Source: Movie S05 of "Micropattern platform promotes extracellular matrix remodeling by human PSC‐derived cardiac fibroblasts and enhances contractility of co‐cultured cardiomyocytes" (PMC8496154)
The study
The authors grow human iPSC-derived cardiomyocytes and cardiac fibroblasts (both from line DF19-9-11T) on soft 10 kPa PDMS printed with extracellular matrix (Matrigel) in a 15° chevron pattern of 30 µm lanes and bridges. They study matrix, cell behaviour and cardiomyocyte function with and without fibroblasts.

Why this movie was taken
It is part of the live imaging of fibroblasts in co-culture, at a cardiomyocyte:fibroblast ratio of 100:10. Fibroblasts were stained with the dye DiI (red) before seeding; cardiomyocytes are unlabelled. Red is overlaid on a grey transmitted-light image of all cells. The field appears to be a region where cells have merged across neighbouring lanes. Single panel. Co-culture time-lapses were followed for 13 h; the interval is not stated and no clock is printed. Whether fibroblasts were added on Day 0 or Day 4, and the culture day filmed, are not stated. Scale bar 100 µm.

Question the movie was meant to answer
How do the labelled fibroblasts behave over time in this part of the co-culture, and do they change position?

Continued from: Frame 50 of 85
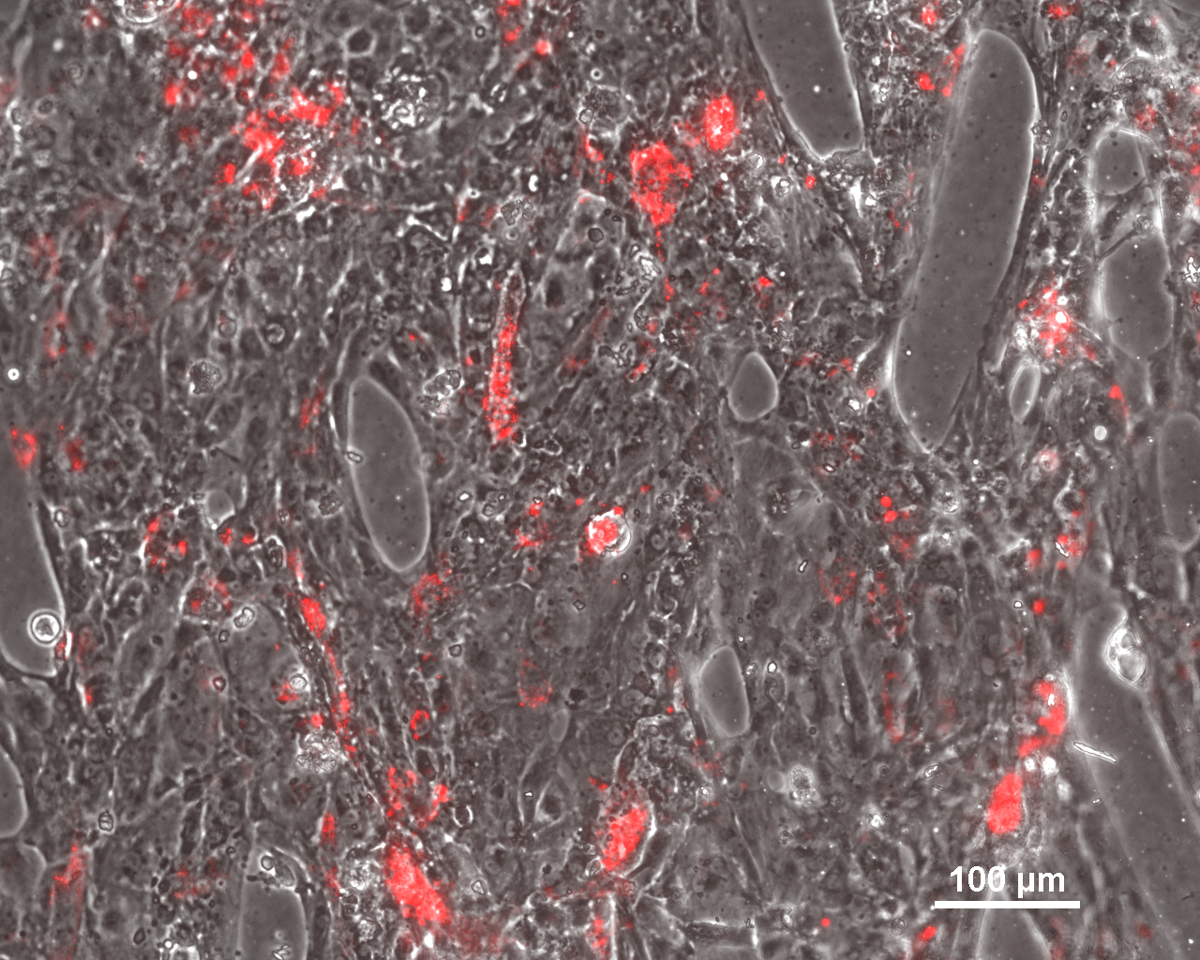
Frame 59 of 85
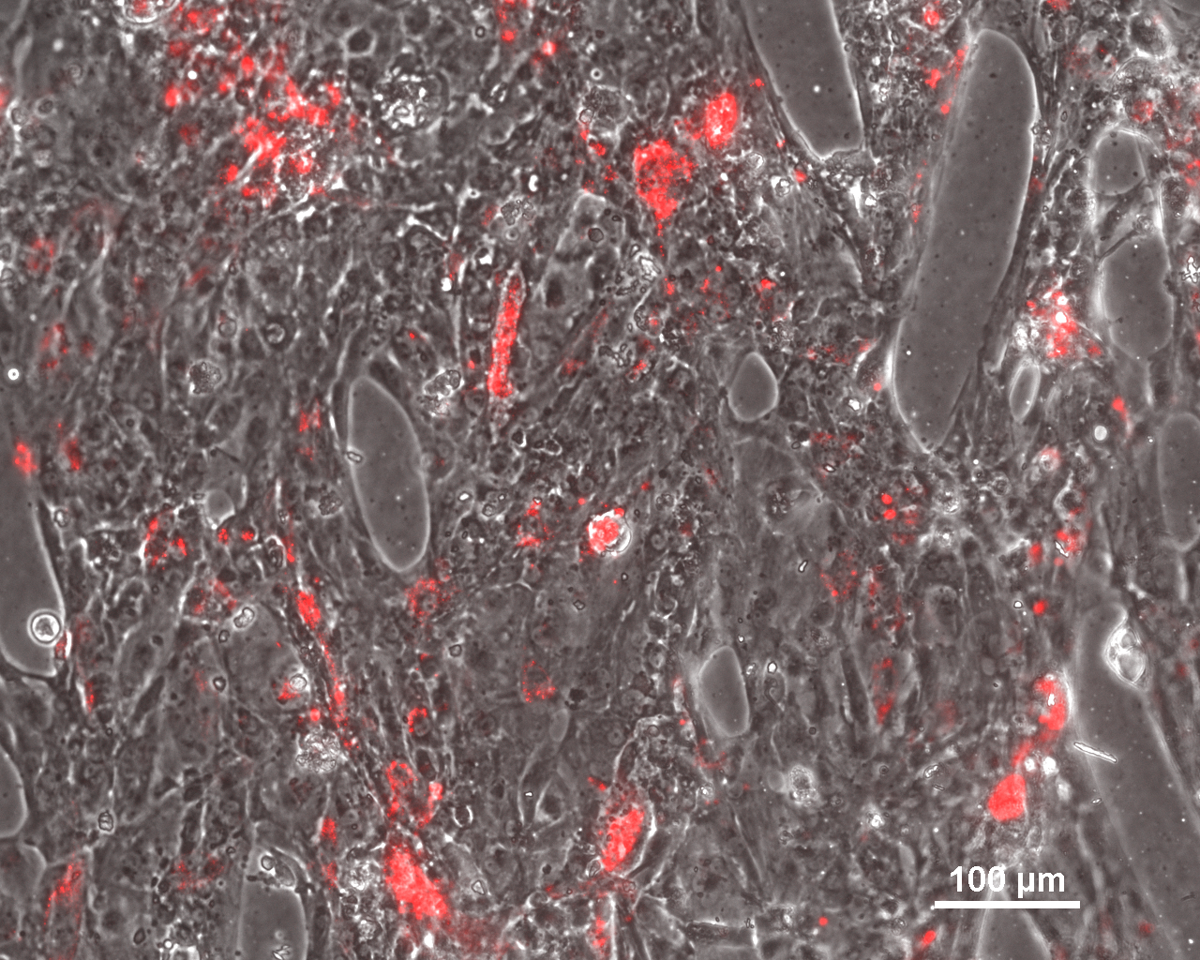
The long spindle-shaped fibroblast now loosens its hold at one end. Its DiI-filled lower end pulls back about 30 µm along the cell's own axis early in this interval, perhaps within half an hour if the movie spans 13 h, then holds. The faintly labelled upper tip stays put while granules fill its dye-poor part. A quick step followed by a pause suggests adhesions releasing and actomyosin drawing in the tail. Faint dye lingers just beyond the withdrawn end, so it may be a thin tail left behind, or the vesicles may have moved up within a cell whose membrane lagged. Without advance of the upper tip, this is shortening rather than migration, and it shows that the spindle's long-held position was not permanent at both ends.

Beside the spindle's upper end, a faint DiI-labelled cell does migrate: it moves about 35–40 µm along the lane axis, front and rear together, almost all in the second half of the interval. That is under an hour if the movie spans 13 h, as fast as fibroblasts on open surfaces (PMC4361054), so the merged layer does not hold every labelled cell back.

Near the lower right-hand gap, the lower cell of the pair becomes more compact while a labelled strand still bridges it to its partner. The other large fibroblasts hold their places.

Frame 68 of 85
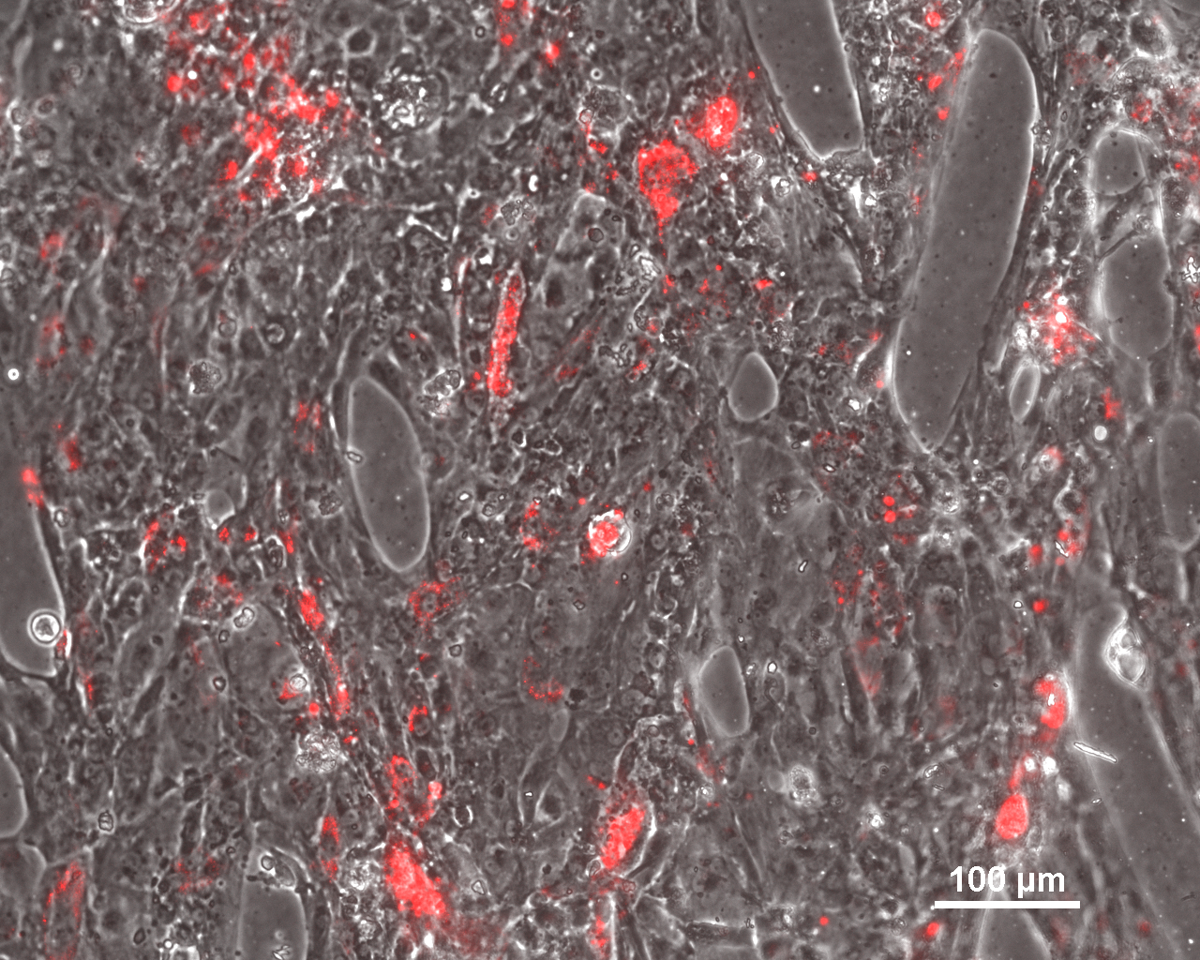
One fibroblast of the pair beside the lower right-hand gap now shifts its whole body. Both its front and rear edges move about 10–15 µm away from its partner, mostly in the first third of the interval, perhaps half an hour if the movie spans 13 h. The body then stays put and rounds into a teardrop, while the labelled bridge thins and becomes patchy. It is probably pulling its body forward while a rear process stays attached, so the earlier view that this pair's lower cell is fixed in place needs softening.

The compact labelled cell at the left gap elongates and slides about 20 µm toward and along the mapped rim, mainly later in the interval; the gap edge may be guiding it. The ring-shaped cell in the lower right of the central sheet backs up about 15 µm, both ends moving together, so it reverses along the lane rather than only drawing in a tip. The faint cell beside the spindle stops and stretches into a thin streak along the lane axis.

The shortened spindle neither re-extends nor advances, supporting retraction rather than migration. Cells move in different directions, so these are individual movements.

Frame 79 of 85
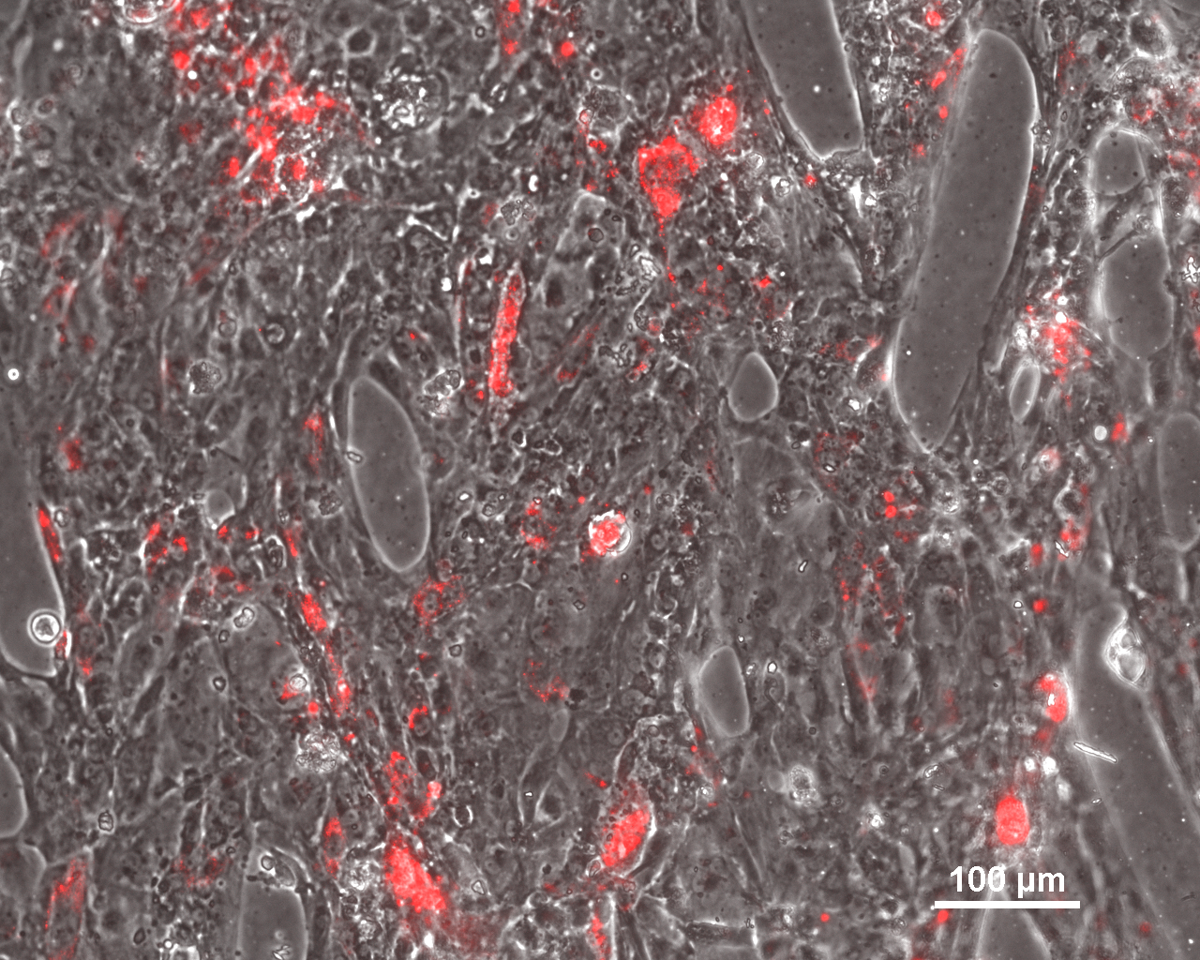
The fibroblast at the left gap now clearly migrates as a whole cell. It moves about 35 µm along the mapped rim, with both ends advancing, and stretches into a narrow spindle aligned with the edge. It travels fastest in the first half of the interval, then slows, averaging roughly 20 µm per hour if the movie spans 13 h. Probably the rim gives it a less crowded, aligned track on which protrusion and rear retraction can proceed, although the gap itself is not imaged live.

In the pair beside the lower right-hand gap, the bridge gradually fades to faint traces as the upper cell becomes compact. The lower cell rounds from a teardrop to an oval with little further advance. This fits retraction of the connecting process, though a thin unlabelled tether could remain.

In the upper-left layer, dim patches stretch into streaks, the lower one shifting about 25 µm, perhaps by slow creeping or dye redistribution. Between there and the oval gap, another faint cell slides nearly 30 µm along the lane axis. The ring-shaped cell in the lower right of the central sheet pauses. The spindle and the other bright bodies hold, so motility is selective rather than sheet-wide.

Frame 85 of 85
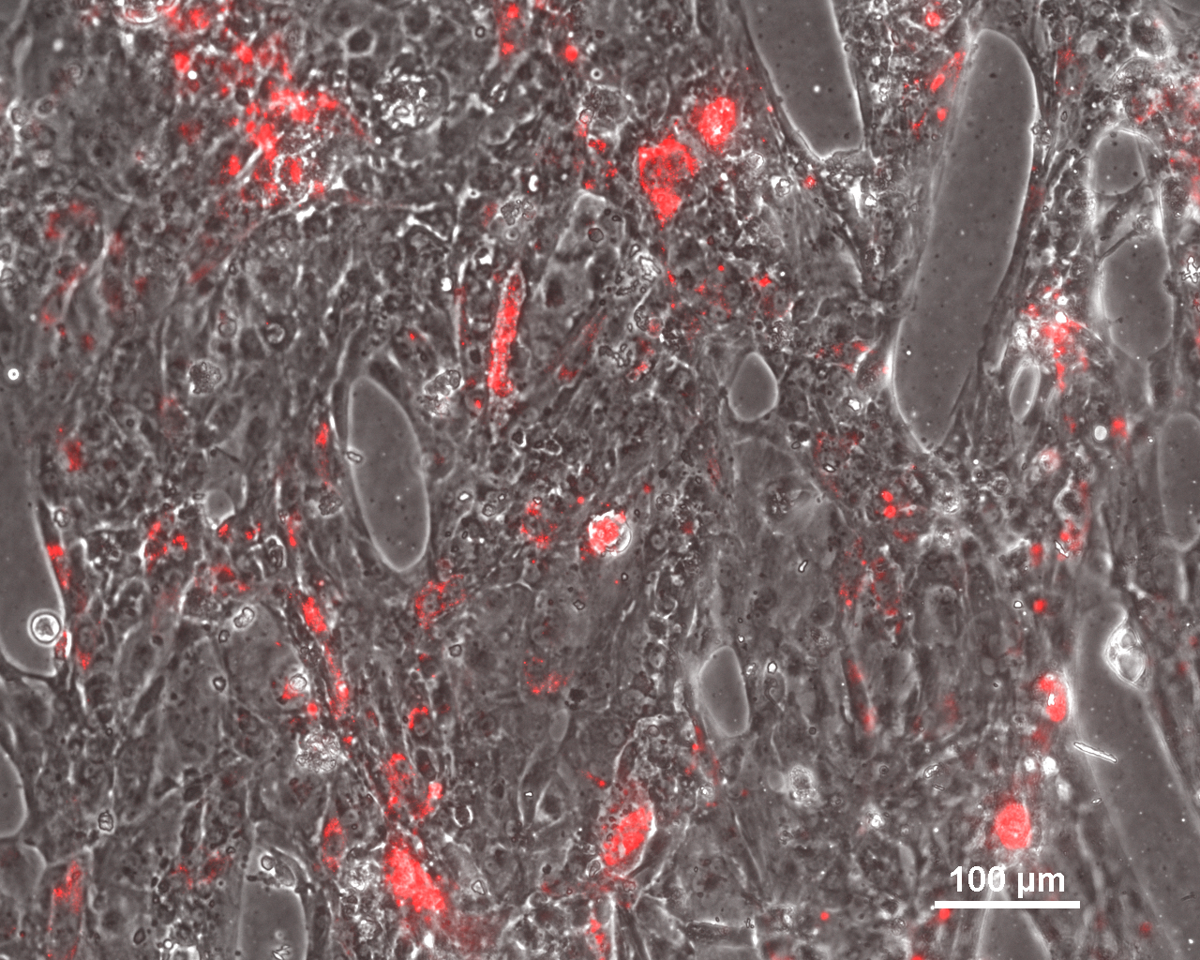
The rim-following fibroblast keeps migrating to the end of the movie. The DiI-labelled cell at the left gap advances about 20 µm further along the mapped edge, with both ends moving, slowly at first and faster in the second half, so its earlier slowing was a pause. Its dye becomes concentrated at the trailing end, perhaps as vesicles gather behind the advancing front.

To the same side of the tissue, the faint cell between the upper-left layer and the oval gap slides about 25 µm along the lane axis, its dye gathering at the rear in the same way. The labelled cell beside the oval gap narrows and shifts about 10 µm toward it. In the lower right of the central sheet, the ring-shaped cell narrows and advances about 20 µm down the lane again after its pause, both ends moving, so it travels back and forth rather than simply lengthening. The upper-left streaks keep their general shape as dye gathers toward one end of the upper one, so creeping and dye redistribution both remain possible there.

The shortened spindle and the large lower bodies hold. Within this merged layer, the brightest fibroblasts mostly remodel in place while several smaller or fainter labelled cells relocate, probably where adhesion and crowding allow.

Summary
In this young heart sheet, cardiomyocytes and a minority of fibroblasts share a printed matrix on soft PDMS. Fibroblasts can move when protrusion, adhesion and actomyosin contraction are coordinated; here neighbours probably restrain some of them. If the 85 frames span 13 h, each is about 9 minutes. Two other time-lapses of the study have 131 frames; if those are 13 h runs at 6 minutes and this movie shares the interval, it covers only about 8.4 h and the speeds are half as high again.

Most of the brightest fibroblasts stayed in place while reshaping their edges and redistributing DiI. Several other labelled cells travelled: a lower-left cell (bright cap about 50 µm, frames 1–59), a ring-shaped cell in the lower right of the central sheet (roughly 70 µm along the lane, frames 12–41), a small cell leaving the right-hand cluster (about 30 µm between frames 30 and 41, about 65 µm in all) and a faint cell beside the spindle (35–40 µm, frames 50–59). Between frames 50 and 53 the long spindle withdrew its dye-filled lower end about 30 µm without advancing its upper tip. By frame 68, one cell of the lower-right pair had shifted 10–15 µm from its partner, and the bridge between them later faded to traces. Meanwhile the cell at the left gap began sliding along the rim; it travelled about 50–55 µm further by frame 85. Neighbouring signals moved in different directions, so these were individual movements.

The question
The movie answers the question partly. In this merged region labelled fibroblasts both remodel and change position. The large lower bodies hold their places from frame 1 to frame 85, and the spindle shortens rather than migrates, but several smaller or fainter cells relocate by tens of micrometres, some steadily and some in bursts.

The movie cannot follow every fibroblast, because faint granules may be vesicles, fragments or dye, which is known to transfer to unlabelled cells and persist in dead ones (PMC10353338). The transmitted-light image is one still repeated in every frame, so cardiomyocytes, gaps and beating are not followed. Nor does the movie show whether crowding causes confinement, since it contains no sparse or fibroblast-only comparison.

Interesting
The clearest steady migrant follows the rim of a bare gap. Edges may offer aligned matrix and less crowding. I am confident of the movement, but guidance rests on one cell and the rim's position is known only from the still; in another movie of this study, with live phase contrast, gap outlines do change. Tracking many fibroblasts at rims and inside the sheet, with live phase contrast and labelled matrix, would test it.

The ring-shaped cell in the lower right of the central sheet advances (frames 12–41), backs up about 30 µm (frames 41–68), pauses, then advances again. It may be a fibroblast shuttling along a lane between myocytes, or a nucleus with its surrounding vesicles moving inside a longer cell. The movement is clear, the identity a guess. A nuclear marker with a cytosolic fibroblast reporter would separate these.

In the central sheet, DiI signal beside a rounded, phase-bright body shifts about 10–13 µm over frames 1–30, rounds up and then stays. The labelled cell may itself have rounded, or may be engulfing a dying cell; because the phase image is a still, the later overlap with that body cannot be confirmed. Live phase imaging or confocal stacks with a death marker and a lysosomal dye would distinguish them.

